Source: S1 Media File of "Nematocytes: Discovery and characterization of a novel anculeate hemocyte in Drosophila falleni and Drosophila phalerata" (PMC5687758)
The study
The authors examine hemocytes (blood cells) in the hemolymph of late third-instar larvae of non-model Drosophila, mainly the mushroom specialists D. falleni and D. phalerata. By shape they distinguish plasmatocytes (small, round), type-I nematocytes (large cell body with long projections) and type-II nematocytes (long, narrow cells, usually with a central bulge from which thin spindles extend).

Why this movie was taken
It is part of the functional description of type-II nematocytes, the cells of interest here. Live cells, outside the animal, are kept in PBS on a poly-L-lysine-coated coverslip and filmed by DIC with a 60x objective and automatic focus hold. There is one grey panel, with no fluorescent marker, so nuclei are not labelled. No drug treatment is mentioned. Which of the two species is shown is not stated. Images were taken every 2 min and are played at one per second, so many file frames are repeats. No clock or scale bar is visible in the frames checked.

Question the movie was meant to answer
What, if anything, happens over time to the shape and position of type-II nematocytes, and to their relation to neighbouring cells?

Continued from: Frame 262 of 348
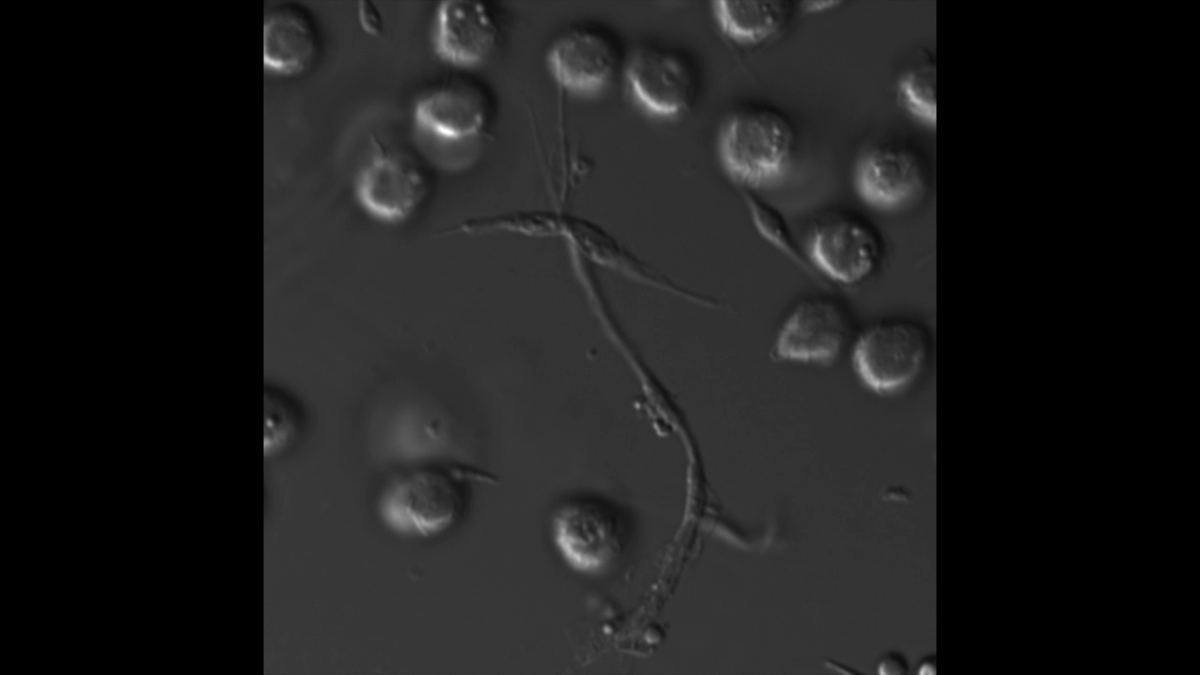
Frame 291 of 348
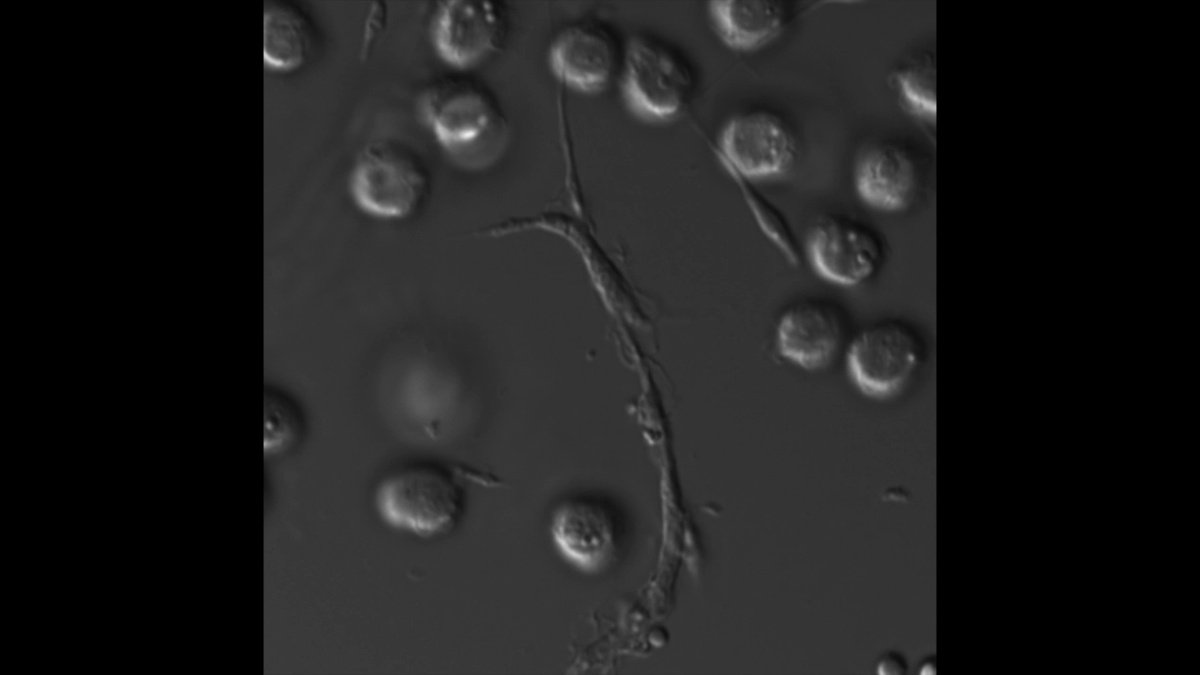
The large nematocyte and the long curved cell have come back side by side, so their alignment is reversible but recurrent, again in what is probably one 2-minute step. The nematocyte's outward arm has swung down and shortened along the curved cell, bending its body, with fine hairs and small loops at the overlap. At the same time the curved cell has come clear of the particle it had passed against since its bend, and it runs straighter. Release of that snag could have let tension pull the two into line; renewed adhesion, or lateral bending and chance overlap, could also do it. The second fine thread is gone, perhaps withdrawn as the curved cell straightened. The slender cell still reaches the junction, now thicker there, and the granular part of the nematocyte's other arm has drawn in again.

The spindle beside the oval hemocyte has changed neighbours. Its arm along that cell has shortened to about half and stops just short of it, while the opposite arm has nearly tripled, passing along one plasmatocyte toward the next. Its bulge moved little, favouring remodelling of the arms over simple sliding.

Lower down, the hooked spindle now lies along the curved cell, and branched threads spread again from the granular end. Plasmatocytes stay in place; the wedge-shaped one rounded up and another elongated.

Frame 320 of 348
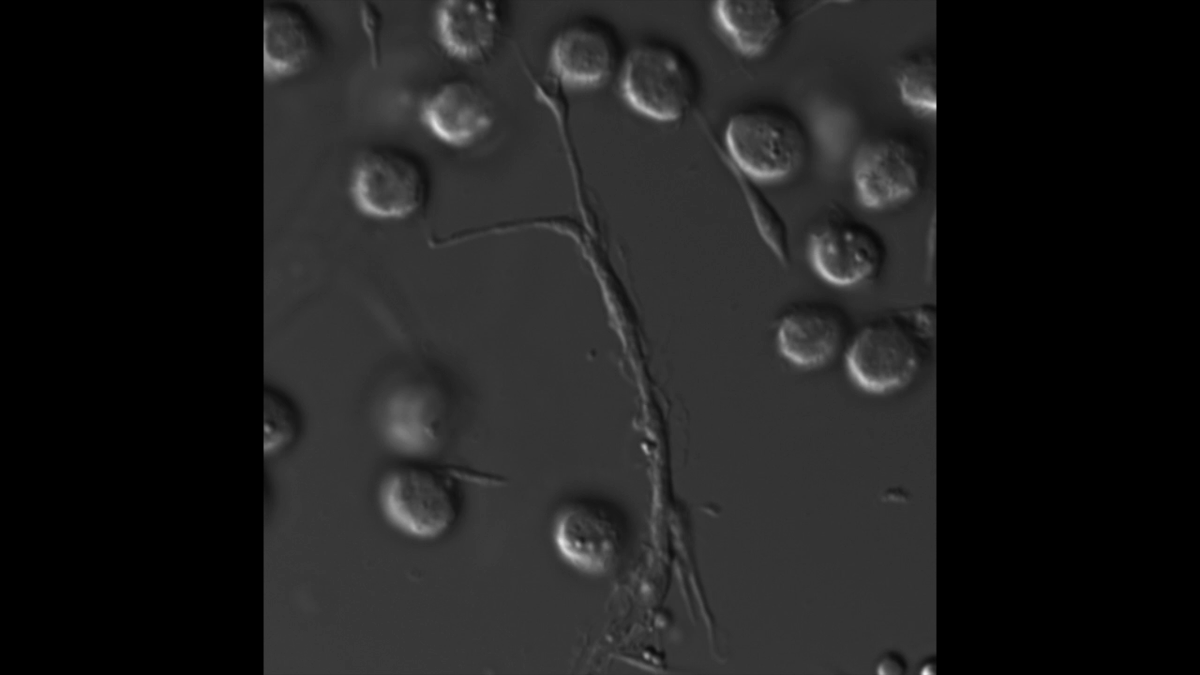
The large nematocyte and the long curved cell have closed into a tighter, straighter bundle, so this alignment has now lasted at least one imaging step and their boundary is hard to follow. That supports adhesion along their sides, perhaps with tension straightening both cells, though overlap can't be excluded and nothing shows fusion. The nematocyte's free arm has meanwhile thinned from a granular taper into a long thread with a hooked tip near the left plasmatocyte. Cytoplasm has probably shifted toward the body as the arm extended, and the hook may mark where the tip caught on the glass.

The slender cell still joins the bundle, but its other end now shows a forked swelling with a fine thread beside the upper plasmatocyte, so its contents have probably moved outward again. Below, two thin processes splay from the bundle where the short spindle lay, and the threads at the granular end have spread. The spindle that had lain along the oval hemocyte now leaves a clear gap to it and keeps its long arm along the neighbouring plasmatocyte, so this exchange of contacts has also lasted one step; its bulge becomes plumper. Plasmatocytes again only adjust their outlines.

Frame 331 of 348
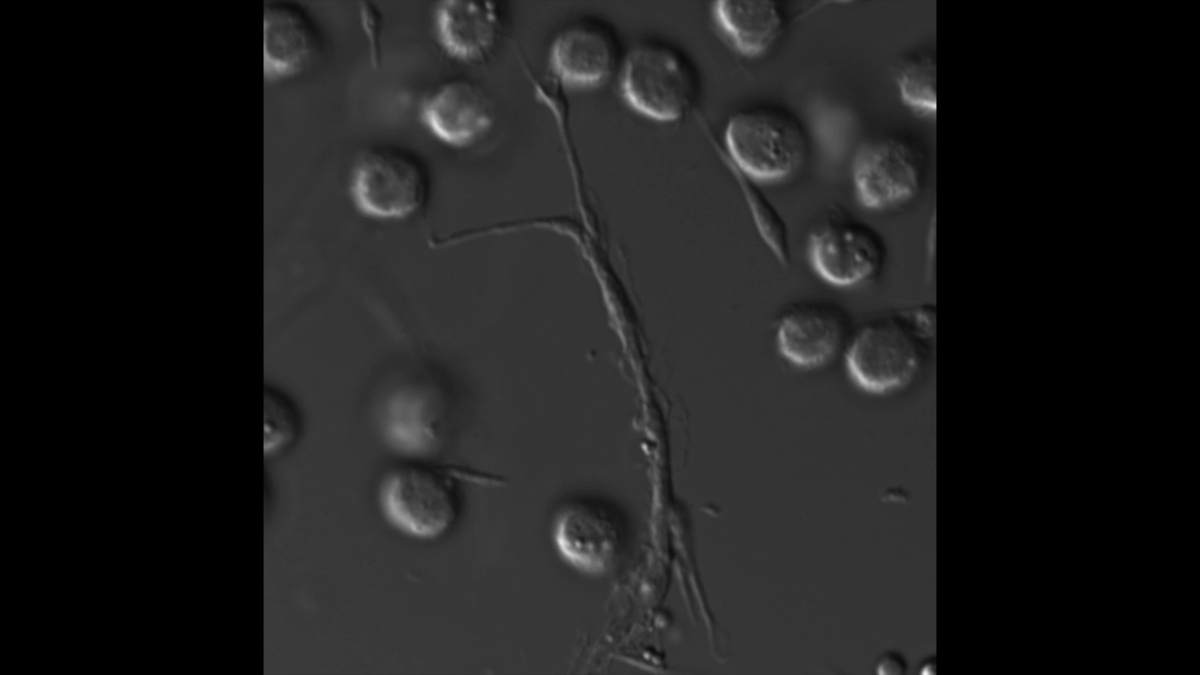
The hemocytes show no visible change: the bundled nematocytes, the hooked free arm, the spindle beside the oval hemocyte and the surrounding plasmatocytes all keep the same outlines. Even the blurred, suspended cells, which should drift most easily, have not moved, so this is almost certainly the same 2-minute exposure shown again rather than a pause in the cells' activity.

The unchanged view therefore adds no evidence that the side-by-side alignment is stable, that the hooked tip is anchored, or that remodelling has slowed. The bundle is still known to have lasted only across the earlier imaging step, and adhesion along the cells' sides remains likely but unproven.

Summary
Thread-like hemocytes on the glass continually redistribute length, probably by cytoskeletal remodelling, while plasmatocytes hold position and adjust only their edges. The file holds 12 separate exposures, so at 2 minutes each it covers about 22 minutes. At 0 min (frame 1) the large nematocyte, of uncertain type, lies apart with two straight arms. By about 6 min (frame 88) type-II-like cells, some probably settled from suspension, meet at a shared junction; by 10 min (frame 146) they have hinged there into one long curved strand, snagged beside a particle on the glass, and a slender cell has reached the nematocyte. The curved cell reaches it at 12 min (frame 175). The nematocyte's arms lengthen, retract and swing around a fairly steady body. The curved cell and nematocyte align at 16 min (frame 233), separate at 18 (frame 262), then realign at 20–22 (frames 291–320), as the curved cell comes clear of the particle, into a bundle that bends the nematocyte's body. Frame 331 repeats the last exposure. Weak, reversible adhesion fits this sequence, but overlap and drift remain possible.

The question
The movie answers partly. Thread-like cells clearly change shape, swing and shift contacts between steps: compare frames 1, 88, 175 and 262. Contacts with plasmatocytes come and go: the spindle beside the oval hemocyte gains and loses a second neighbour (frames 146–204), then leaves the oval cell for the plasmatocyte on its other side (frames 262–320). Contacts among thread-like cells also break, yet recur and end in a bundle (frames 233, 262, 291, 320). The movie does not show whether they adhere, fuse or signal, what drives the movement, or what it does in the larva. Fusion is a real alternative, since elongated hemocytes of *Zaprionus indianus* can fuse into multinucleated giant cells (PMC10768004). Two-minute gaps make some identities uncertain, the largest cell may be type I, and charged glass and PBS may alter behaviour.

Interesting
1. The final bundle contains thread-like cells but no plasmatocytes (frames 291–331). This could mean selective adhesion, perhaps useful in encapsulation: multicellular, web-like structures have been reported in wasp-infected *D. falleni* and *D. phalerata* (PMC11011451). Confidence is low, since long cells meet more often by chance, and in a companion movie of this study a web of such threads also runs along plasmatocytes. Mixing labelled cell types, blocking candidate adhesion proteins and comparing contact lifetimes with a chance-encounter model would test it.

2. The spindle by the oval hemocyte changes its long arm from one side to the other while its bulge stays nearly in place: one arm nearly triples as the other halves (frames 262–291). The bulge could anchor two competing arms. Confidence is moderate that the arms exchange, low on mechanism. *D. falleni* and *D. phalerata* are known to make anucleate cell fragments that carry mRNA (PMC10768004), so such remodelling may not need a nucleus, but none can be scored here. Faster imaging with live actin, microtubule and nuclear labels, plus drugs against each filament, would test it.

3. Fine hairs and loops fringe the bundle, and threads splay from its granular end (frames 291–331). They could be retraction fibres, secreted matrix or early damage in PBS. Confidence is low. Membrane and matrix stains, a viability dye, and filming in hemolymph-like medium would separate these.

